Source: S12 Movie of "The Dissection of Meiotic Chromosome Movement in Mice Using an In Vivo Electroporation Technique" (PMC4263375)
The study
The authors electroporate DNA into the testes of live mice so that germ cells make GFP-tagged proteins, then film isolated spermatocytes to study how chromosomes move in meiotic prophase I and what the cytoskeleton contributes.

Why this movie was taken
It belongs to a drug series (solvent control, each drug alone, both together); this is the combined treatment, 5 µM nocodazole (against microtubules) plus 10 µM cytochalasin D (against actin). The cell is a wild-type spermatocyte from a 17-day-old mouse; the related figure calls these cells pachytene. Green: GFP-TRF1 (telomeres) and GFP-SCP3 (chromosome axes), both in the same channel. Blue: Hoechst 33342 (DNA; pericentromeric heterochromatin stains intensely). Single panel, cells attached to the dish, 33°C. Stacks of 7–12 sections 1 µm apart were taken every 30 s for a stated 3.5 min; this file has 7 frames. It is not stated whether the frames are projections. No clock or scale bar is visible in the frames supplied.

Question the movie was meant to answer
With both drugs present, do the telomeres, chromosomes and outline of the nucleus change position or shape over time, and if so how much?

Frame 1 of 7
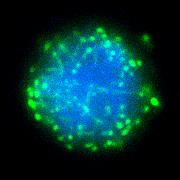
This is a mouse spermatocyte in meiotic prophase I, described as pachytene, when homologous chromosomes are normally paired along their full length. Each bivalent is organised around an axis containing SCP3, and its telomeres are anchored in the nuclear envelope. From other work, SUN1 and KASH5 bridge the envelope at these anchors and couple telomeres to cytoplasmic dynein, which walks on microtubules and so drags the chromosome ends along the envelope. Actin could support, transmit or restrain that force. Nocodazole and cytochalasin D together should remove most of both filament systems, so the test is whether any motion or nuclear deformation remains.

The telomeres still appear peripheral: many GFP foci ring the Hoechst-stained chromatin, as expected if the anchors survive the drugs. They are spread around the nucleus rather than gathered into one bouquet, though some sit in small groups. Foci over the interior could be telomeres on the upper or lower envelope. Fainter short streaks there are probably SCP3 axes, but both proteins share a channel, so identities are inferred. A few outlying spots beyond the main ring may not be telomeres at all. The nucleus looks roughly round, and one frame cannot yet show whether anything moves.

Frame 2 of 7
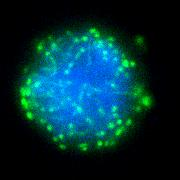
The spermatocyte's nucleus shifts almost as a unit over this interval (nominally 30 s), while its telomeres barely rearrange. Nearly all foci, the probable axis streaks and the Hoechst-stained chromatin move the same way by about 6% of the nuclear width, with perhaps a degree of rotation. The outlying spots travel with them, so the whole cell or the stage probably drifted; dynein pulling on individual telomeres should instead send neighbours different ways.

Once that shared shift is discounted, the clustered telomeres on one flank and the close pair on the opposite side keep their arrangement, and the nuclear outline does not clearly deform. Two foci at the lower edge end up closer together, but the difference is small and could come from a change in focus, which probably also explains why the brightest flank focus now looks broader and fainter. This fits telomeres that remain anchored but are not strongly pulled, though one interval, without the control cell, cannot show that the drugs are responsible.

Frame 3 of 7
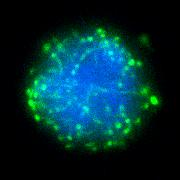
The spermatocyte's nucleus jumps back the way it came, again as a nearly rigid body, with its chromosomes carried along rather than pulled individually. Almost all telomere foci shift together by about 5% of the nuclear width, opposite to the previous interval, and end within about 0.5% of where they stood in frame 1. Such a return does not fit steady drift; stage repositioning or rocking of the whole cell is likelier, and the outlying spot near the upper edge roughly follows. Foci on one flank also dip slightly while those opposite rise, and the lower ones travel furthest, which fits a rotation of one to two degrees.

Probable SCP3 axes can be followed: one runs inward from a flank telomere, and another bends away from an upper telomere. They keep their course relative to those ends, as expected if telomere and axis move together. Within the clustered flank, and in the group opposite, some spacings change by only 1–2% of the nuclear width, which changing focus could explain. The nuclear outline stays round. The residual telomere motion is therefore small, consistent with little cytoskeletal pulling.

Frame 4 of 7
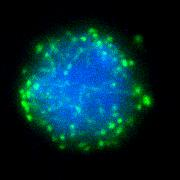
The spermatocyte's nucleus reverses once more, shifting bodily by 5–6% of its width, and its telomeres still do not move independently. Foci at the top, bottom and both flanks travel almost equally far in the same direction and land close to where they were in frame 2, so the nucleus is alternating between two places rather than drifting. The slight rotation suggested last interval does not continue, which argues against steady turning. The outlying spot moves the same way and nearly as far, which favours displacement of the whole cell or the stage over forces on the nucleus alone.

Chromosome layout inside is preserved: the paired interior foci keep their spacing, and the curved probable SCP3 axis above them keeps its course. Residual differences between telomeres are mostly about 1% of nuclear width, too close to localisation error to call active movement. One lower-flank focus dims, probably through refocusing rather than detachment. The outline stays round. With both filament systems targeted, this fits anchored telomeres under little pulling force, although occasional movements shorter than the sampling interval could be missed.

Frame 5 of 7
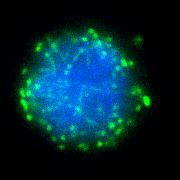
The spermatocyte's telomeres hold almost still, and this is the clearest view of that so far because the back-and-forth bodily shift of the previous intervals has paused. Most foci on both flanks, at the top and at the bottom stay within about 1% of nuclear width of where they were, with no shared direction. The outlying spot nearly stops too, which fits the earlier shifts having carried the whole cell or the stage.

The clustered flank telomeres keep their order, the paired interior foci keep their spacing, and both probable SCP3 axes near them hold their curves. Chromosome ends and axes are therefore nearly static over this interval, as expected if anchored telomeres receive little cytoskeletal force. One focus on the upper flank looks longer, as it did in frame 1, while a diffuse patch opposite spreads out. With several foci also changing brightness, a small focus change is likelier than telomeres separating. The nuclear outline remains round. The control cell is still needed to attribute this stillness to the drugs.

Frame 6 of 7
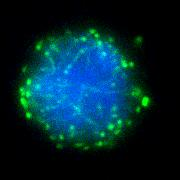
The spermatocyte's nucleus probably turns slightly as a unit, by about one degree and in the opposite sense to the turn in frame 3, while its chromosomes stay in place relative to one another. Telomeres on the clustered flank now rise, those opposite dip, and upper and lower foci shift in opposite directions. Most move only 1–2% of the nuclear width. The outlying spot barely moves, but it misses the place this turn predicts by only about 1% of nuclear width, no more than in earlier intervals. It therefore cannot tell rotation of the nucleus inside the cell from rocking of the whole cell.

A few telomeres depart from this pattern: in the clustered flank, outer foci rise while inner neighbours hardly move. Weak individual movement cannot be excluded, but these differences are comparable to refocusing, which probably also resolves one lower focus into two. The paired interior foci keep their spacing, and the curved probable SCP3 axis keeps its course. The outline stays round. Any residual force is therefore weak and does not visibly rearrange the chromosomes.

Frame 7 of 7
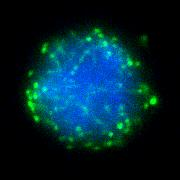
The spermatocyte's nucleus moves as a rigid body again, shifting by about 5% of its width and turning about two and a half degrees while its telomeres keep their layout. The shift carries it back to within about 1% of where it stood in frames 1 and 3. Lower foci travel almost twice as far as upper ones, the clustered flank dips and the other rises: the same sense as the turn in frame 3, and the reverse of the one in frame 6. The nucleus therefore rocks rather than turning steadily. The outlying spot moves nearly as this shift plus rotation predicts, so rocking of the whole cell or a stage movement is likelier than rotation inside the cell.

The flank cluster keeps its order and the paired interior foci their spacing. A faint focus beside the brightest one draws closer by about 2% of nuclear width, too little to separate from refocusing. The curved probable SCP3 axis keeps its course; GFP has faded by about a quarter since the start, probably by bleaching.

Across the seven frames, no telomere clearly moves on its own and the nucleus stays round. This fits anchored telomeres receiving little cytoskeletal force; attributing it to the drugs requires the solvent control.

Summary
In a pachytene spermatocyte, each paired chromosome's SCP3-containing axis ends in telomeres anchored to the nuclear envelope. From other work, SUN1 and KASH5 link these anchors to dynein on microtubules, and blocking microtubules or dynein markedly reduces telomere movement (PMC6791847); actin may support or restrain the motion. Here both filament systems were targeted.

From 0 to 3.0 min (nominal times), the telomeres stayed spread around the envelope, with a persistent cluster on one flank, and probable SCP3 axes kept their courses. The nucleus shifted as a unit by about 5–6% of its width at 0.5, 1.0, 1.5 and 3.0 min, reversing each time, and held still around 2.0–2.5 min. It thus alternated between two places: frames 1, 3 and 7 nearly share one, and frames 2, 4, 5 and 6 the other. It also rocked by one to two and a half degrees, turning one way in frames 3 and 7 and the other way in frame 6. GFP faded by about 28%, probably through bleaching.

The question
Position changes, but almost only for the whole nucleus. After discounting its shift and turn, most telomeres move only about 1–2% of nuclear width between frames, close to the effect of refocusing. No telomere clearly travels alone, and the outline stays round.

The study's other cells of the same age behave differently. In the control, the nocodazole-only cell and the cytochalasin-only cell, telomeres and nuclear contents rearrange visibly between 30 s frames; the nocodazole-only nucleus also becomes angular and elongated. After the best rigid alignment, successive GFP patterns correlate at 0.89–0.94 here, but at only about 0.2–0.4 in the control, 0.2–0.5 with nocodazole and 0.2–0.3 with cytochalasin D. Rolling in depth could lower those values. The contrast suggests that microtubules and actin both contribute to movement, and that removing both leaves little. The movie answers the descriptive question clearly at 30 s sampling. It answers only partly overall: fast excursions could be missed, each condition is one cell, and nothing here shows that this cell was otherwise healthy.

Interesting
1. The nucleus returns to nearly the same position after each reversal, and the outlying spot largely follows. Stage repositioning is likely; cell rocking on its attachment is possible. Moderately sure. Beads fixed to the dish, filmed with the cell, would separate these.

2. Several telomeres stay clustered on one flank throughout. They could share pericentromeric heterochromatin, since mouse chromosomes have a centromere near one end, but no intense Hoechst block sits there, or they could be a remnant of bouquet clustering. About 80 GFP peaks are resolved, whereas full synapsis should leave 41 telomere attachment sites (from PMC6791847: two per autosomal bivalent, three for XY). Some peaks may be beads along axes, or the cell may be less advanced than stated. The persistence is clear, the cause a guess. Centromere labelling, plus staging with SYCP1 and H1t, would test it.

3. The brightest focus, on the opposite flank, keeps a diffuse patch beside it, towards which a probable axis runs. It could be several associated telomeres, a sex-chromosome end or a GFP aggregate. Low confidence. Fixing the same cell, then staining endogenous TRF1, SCP3 and γH2AX (which marks the XY body), would distinguish them.

